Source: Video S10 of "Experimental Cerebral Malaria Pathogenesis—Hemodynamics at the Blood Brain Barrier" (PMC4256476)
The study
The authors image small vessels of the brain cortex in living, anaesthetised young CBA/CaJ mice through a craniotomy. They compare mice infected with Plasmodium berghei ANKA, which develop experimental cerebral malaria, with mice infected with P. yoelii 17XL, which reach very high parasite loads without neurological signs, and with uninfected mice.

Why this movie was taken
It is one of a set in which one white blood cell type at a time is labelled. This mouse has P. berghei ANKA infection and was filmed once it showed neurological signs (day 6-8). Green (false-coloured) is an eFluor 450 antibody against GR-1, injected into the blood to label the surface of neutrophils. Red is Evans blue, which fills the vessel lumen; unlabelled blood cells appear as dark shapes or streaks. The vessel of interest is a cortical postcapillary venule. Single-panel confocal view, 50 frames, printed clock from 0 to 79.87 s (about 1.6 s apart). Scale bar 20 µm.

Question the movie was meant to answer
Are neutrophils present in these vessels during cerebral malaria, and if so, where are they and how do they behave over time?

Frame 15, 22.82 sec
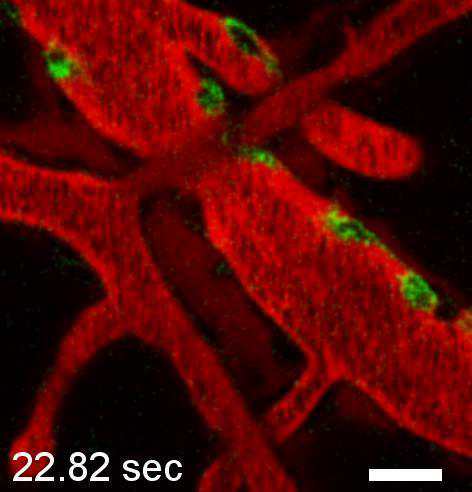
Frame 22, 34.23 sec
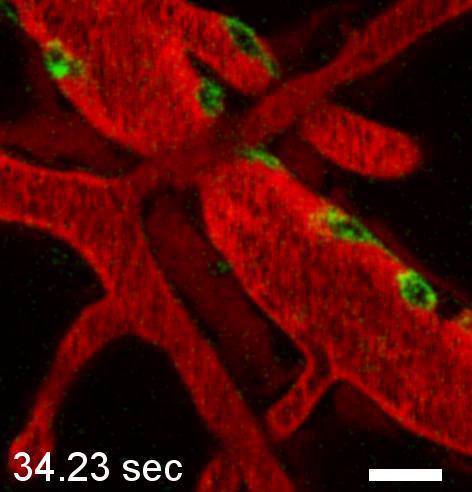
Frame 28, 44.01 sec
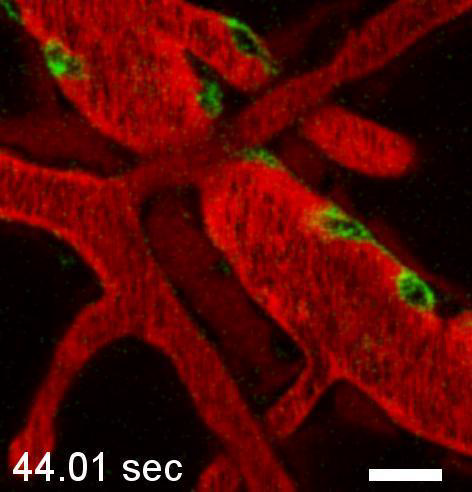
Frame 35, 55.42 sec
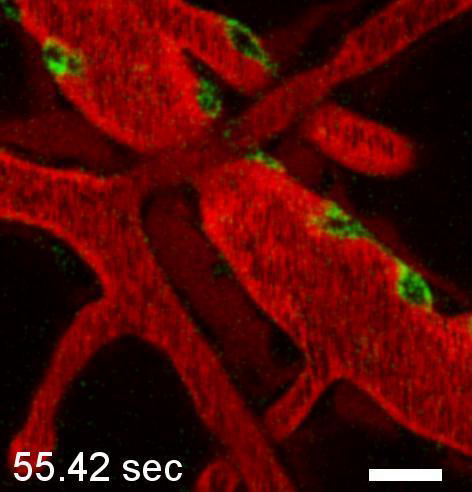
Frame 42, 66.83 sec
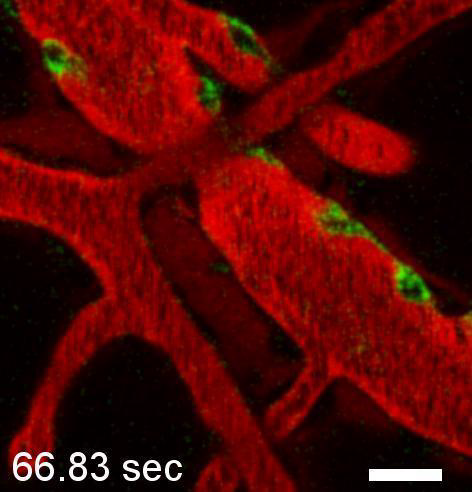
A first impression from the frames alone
A thin GR-1-labelled strand develops along the wall and comes to span the gap between two cells. Seen: the early gap is mostly Evans blue against the wall. As the elongated cell's rear draws in, a thin labelled line extends along the wall, reaches the round cell's pointed end by about frames 20-28, stays through the middle of the movie and fades near the end. Known: leukocytes under flow can leave long tails, retraction fibres or membrane trails. Inference: this may be a trailing tail, a deposited membrane trail, or a physical bridge. Deposited GR-1-bearing membrane on brain endothelium would be of interest in its own right.

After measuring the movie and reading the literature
A crawling white blood cell trails a tail
In a brain vein of a mouse with cerebral malaria, one labelled white blood cell creeping along the wall trails a thin tail about 10 micrometres long; the tail brightens over 80 seconds and runs into the front of the next cell, which is creeping the same way.

A white blood cell that creeps along a vessel must let go of the wall at its rear. When it lets go slowly, the rear is drawn into a thin tail. That is the likeliest reading here, but it rests on one cell, and the tests that would prove it (two colours, a z-stack, filming until a cell leaves) cannot be run on this movie.

The strand is real: a GR-1-labelled line on the wall between an elongated cell and a rounder cell behind it. It belongs to 1 of 6 labelled cells fully in view; a seventh object is cut off by the frame. Label over the gap rises from 31 to 70 grey levels, while two other walls stay between 6 and 11. Halo from the round cell is too weak to explain it.

The first reader's timing needs correcting. A tail is attached to the elongated cell from frame 1. Early on, its far end is no brighter than the brightest patches of ordinary wall, so full spanning is only clear from about frame 26. It does not fade; its far end thins.

After drift correction, the leader's rear moves 4.8 µm and the follower 3.0 µm the same way in 80 s. The gap lengthens from 10.3 to about 12.3 µm. The paper calls the cells arrested; 2 of 6 creep clearly.

Two results limit the reading. The strand's far end brightens before the follower covers it, so a static tail is not the whole story. Whether the strand stands still on the wall is unresolved: a first test suggested it, a fuller one did not. The dye edge stays equally sharp, which speaks against a large focus change but not a small one. Ownership, attachment and the cause of brightening are inference. A detached trail or a bridge is not shown.

In the source paper, the passages read do not mention it, and its Figure 2 panel of this field shows no evident strand. Five other movies show none by eye, but the automatic check was unusable in four of them and none has a matching pair.

The nearest paper opened reports the same structure in inflamed muscle venules, with 35% of wild-type tethers about 10 µm or longer. What remains new is the setting, and one follower reaching one tail. The antibody also binds Ly6C, and another brain-imaging study found adherent monocytes but no stationary Ly6G+ cells, so 'neutrophil' is unproven.

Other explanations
1. Both cells contribute: leader's tail plus a thin front process of the follower, meeting about frames 26-35; about 17%. For: the weakest point lies beside the follower in frames 1-25, and the follower then becomes pointed. Against: no separate process is resolved. 
2. A flat edge or tail present throughout that only comes into focus; about 12% as the sole account, likely a contributor. For: faint line from frame 1; about 3 px drift. Against: the dye edge beside the strand keeps its sharpness (maximum slope 17.6, 17.2, 16.9, 16.5, 17.0) and control walls do not brighten. A small local change is not excluded. 
3. Detached membrane deposit; about 4%. For: it lies along the wall. Against: it is joined to a cell in every block and detachment is never filmed. 
4. Adhesive bridge or membrane continuity between cells; about 1-2%. Contact in one plane at 1.8 µm apparent width does not show it. 
5. Bleed-through, endothelial label or compression artefact; under 1% (wall controls; bleed ratio 0.01 in S10).

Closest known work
Nearest, opened: PMC13694715, confocal intravital imaging of TNF-inflamed mouse cremaster venules: intraluminal neutrophils with elongated uropods tethered to endothelium, 35% of wild-type tethers about 10 µm or longer, plus deposited fragments. Same structure and length. Left as new: brain venule, cerebral malaria, and a second cell creeping up to the tail, once. 
PMC4928115 (opened): rolling neutrophils in a flow chamber, tethers averaging 9.8 µm, up to 30 µm, some seen with Ly-6G antibody. Differs: rolling at high shear. 
PMC10431918 (opened): elongated neutrophil uropods that fail to detach without CD31. Differs: at the outer vessel wall. 
PMC4102563 (opened): PbA-infected brain by two-photon; adherent cells mostly Ly6C+ monocytes, no stationary Ly6G+ cells; no tails in passages read. 
PMC8230032 (abstract only): about 20 µm tethers occur in vessels in vivo. 
PMC3405497 could not be opened and is not used.

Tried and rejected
Phase-correlation drift read under 1 px, probably pinned by a fixed pattern; least-squares matching of vessels gave about 3 px and replaced it. Thresholded tail-tip position merges with the follower after frame 25 and was dropped. The claim that the strand's bright and dim pattern is fixed to the wall was withdrawn after a check. The thin-extension detector was kept for S10 only, since its hits elsewhere are uninterpretable. Halo and wall label were tested and rejected as sources. Flow direction was not determined. Searches for neutrophil trails or migrasomes in vessels returned nothing closer; they cover titles and abstracts of open papers only.

